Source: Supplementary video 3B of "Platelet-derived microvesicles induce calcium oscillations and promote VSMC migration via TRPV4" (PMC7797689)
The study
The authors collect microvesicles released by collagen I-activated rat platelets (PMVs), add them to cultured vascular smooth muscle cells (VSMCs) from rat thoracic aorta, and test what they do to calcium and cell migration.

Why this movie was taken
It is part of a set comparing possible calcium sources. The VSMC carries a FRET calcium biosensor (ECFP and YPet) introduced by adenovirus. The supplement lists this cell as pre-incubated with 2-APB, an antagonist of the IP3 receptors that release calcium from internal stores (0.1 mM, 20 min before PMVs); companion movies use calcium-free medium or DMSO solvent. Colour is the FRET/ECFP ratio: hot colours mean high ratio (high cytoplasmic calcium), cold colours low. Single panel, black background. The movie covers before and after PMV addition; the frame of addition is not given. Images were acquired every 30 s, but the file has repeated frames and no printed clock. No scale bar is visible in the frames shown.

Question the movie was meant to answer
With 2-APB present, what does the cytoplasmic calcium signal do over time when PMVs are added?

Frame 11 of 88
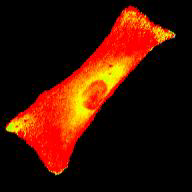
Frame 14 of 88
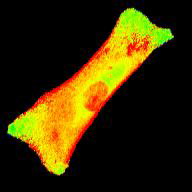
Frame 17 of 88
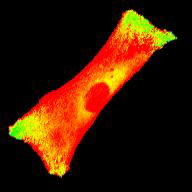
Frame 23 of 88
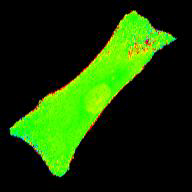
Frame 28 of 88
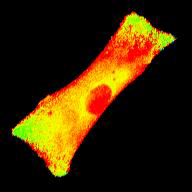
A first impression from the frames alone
With 2-APB listed as present, the cell makes one large, longer calcium rise and then discrete repeated spikes instead of silence or a plateau. Seen: the ratio jumps at frame 11, is nearly saturated at 12, is still high at 14 and is back near rest at 16. It saturates again at 17, then spikes at 22, 28 and later with low troughs between (16, 23, 29). The first rise lasts several frames, while many later ones are close to single-frame, so the first may be a different process. Established: 0.1 mM 2-APB also inhibits store-operated entry, and entry commonly supports sustained plateaus. Inference: the drug may remove the sustained component and expose an oscillator that uses ryanodine receptors or incompletely blocked IP3 receptors, so its effect would be on the pattern and duration of signalling, not on the presence of a response. My notes describe a mostly sustained rise in the DMSO companion, which fits, but that is one cell against one cell, and spontaneous spiking or a fluid-addition response is not excluded.

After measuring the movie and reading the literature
Spiking "2-APB" cell is probably the control
The one muscle cell in this movie does give a large calcium rise and then repeated spikes, but the paper's own figure shows the same cell as the drug-free (DMSO) control, so the spikes cannot be credited to the drug 2-APB.

Two tests that would settle this could not be run: the raw acquisition labels are not public, and the figure could be matched to the movie only by eye. Everything below rests on one cell.

A vascular smooth muscle cell given platelet microvesicles answers with a large rise in cytoplasmic calcium and then keeps spiking. The first reader took this cell to be treated with 2-APB and proposed that the drug had stripped away a sustained component and exposed an oscillator. The spikes are real. The drug story does not hold.

The colour index sits at 0.40 before addition, reaches 0.98 at frame 12 with 93% of the cell saturated, falls to 0.54 at frame 16 and rebounds to 0.89 at frame 17. Eight peaks of at least 0.08 occur between frames 17 and 44. The largest involve nucleus and cytoplasm together; later ones are patchy. The troughs never return to rest: the lowest lies above the highest baseline frame. The sustained part has therefore not been removed. Only 56 images are distinct, frames 57-88 are recycled and frame 10 is a misplaced late image. Sampling at 30 s and a saturated peak prevent any statement about spike width.

The decisive point is identity. All three Figure 3A panels in the DMSO row show this cell, matching frames 2, 11 and 32. The cell in the file listed as DMSO appears in the 2-APB row. Of six files opened, the supplement's list disagrees with the figures in five; for set 4 the main text sides with the figure. The averages in Figure 3B agree with the figure labels. Against this, panel times fit the stated frame interval only loosely, and the figure itself could be wrong.

Other movies give limited help. Among three cells that the figures show with PMVs, normal calcium and no 2-APB, two spike (this one and 4C, which had nifedipine) and one, 2B, decays smoothly. So 2-APB is not needed for spiking, but no second DMSO-only cell was tested. The cell shown as medium control (2A) also jumps and fluctuates, so a response to fluid addition is not excluded here.

Read this way, the movie shows what the paper already reports for control cells. The reversed idea, that 2-APB smooths the response, rests on one cell and a non-significant difference in frequency (0.20 vs 0.27). 2-APB is known to act on store-operated entry too and to reduce calcium rises in airway muscle. What causes the spikes is untested. The useful result is a warning to check these video labels against the figures before reuse.

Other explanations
1. The first reader's idea: the cell had 2-APB, which removed the sustained part and exposed an oscillator. For: the supplement list. Against: Fig 3A, the raised troughs, and a 2-APB average in Fig 3B that is itself a plateau. About 0.03. Ryanodine or store involvement: untested.
2. The cell had 2-APB, and spiking is simply unaffected. This is the paper's own conclusion: frequency 0.200 against 0.273, not significant. It needs Fig 3A to be wrong. About 0.1.
3. Cell-to-cell variation decides spikes or plateau, whatever the drug. Compatible with the best explanation; about 0.6 as the reason why 3B and 3C look different. For: among the 3 PMV cells in normal calcium that the figures show without 2-APB, 2 spike (this one, 4C) and 1 does not (2B). Against: 4C has nifedipine by the figure, and three cells cannot separate variation from treatment.
4. Fluid addition or spontaneous activity. For: the cell shown as DMEM control in Fig 2C (file 2A) jumps from 0.31 to 0.50 at frame 4 and then fluctuates, with more peaks per frame than this cell after scaling to the first rise (0.239 against 0.217). Against: averaged DMEM cells are flat (frequency 0.0105), and baseline here has only a bump at frame 2 and a small one at frame 7. No vehicle addition exists for this cell. About 0.1 as the main cause of the spikes; a partial contribution is not excluded.
5. Pure artefact (display, focus, frame order). Duplicates and a misplaced frame 10 are real, but frames 11-56 are in order and the large spikes involve several regions. About 0.02 for the spikes as a whole.

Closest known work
- PMC7797689 (source, opened), nearest: same cell and same pattern; initial peak and oscillations reported and plotted. Left as new: only the conflict between video list and figures, which is a labelling matter and not biology.
- PMC11048225 (opened, passages read): airway smooth muscle, cytoplasmic calcium FRET sensor, 100 uM 2-APB substantially reduced the PDGF-induced rise. Same drug and dose; different cell and stimulus.
- PMC2268754 (opened, passages read): intestinal smooth muscle, muscarinic stimulus; abrupt upstroke, then a lesser rise or oscillations; 30 uM 2-APB nearly abolished the upstroke. Same two-phase shape; different tissue and trigger.
- PMC7460636 (opened, passages read): 2-APB inhibits store-operated entry at about 50 uM and potentiates it at 5 uM, so it is not selective for IP3 receptors.
- PMC10816018 (review, opened, passages read): TRPV4-linked calcium oscillations are a known class; cites the source paper.
- PMC3723852 (abstract only, not opened): model in which store-operated entry sustains airway smooth muscle oscillations.

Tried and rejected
- Treating all 88 frames as data: rejected, only 56 are distinct and one is misplaced.
- Reading the frame 10 value (0.69) as the start of the rise: rejected, it is a late frame.
- First rise as a separate, longer process: not testable, because of saturation and 30 s sampling.
- Drug comparison of 3B against 3C in either direction: rejected as evidence, with one cell each, conflicting labels and cell-to-cell variation.
- Spike counts across movies on one absolute threshold: colour scales differ. Scaled to the first rise, peaks per frame are 0.217 (main), 0.167 (4C), 0.239 (2A, shown as DMEM control), 0.143 (3A, calcium-free), 0.094 (3C) and 0 (2B). The values for 2A and 3A go against spiking being a clean PMV signature, though scaling magnifies small fluctuations where the first rise is small.

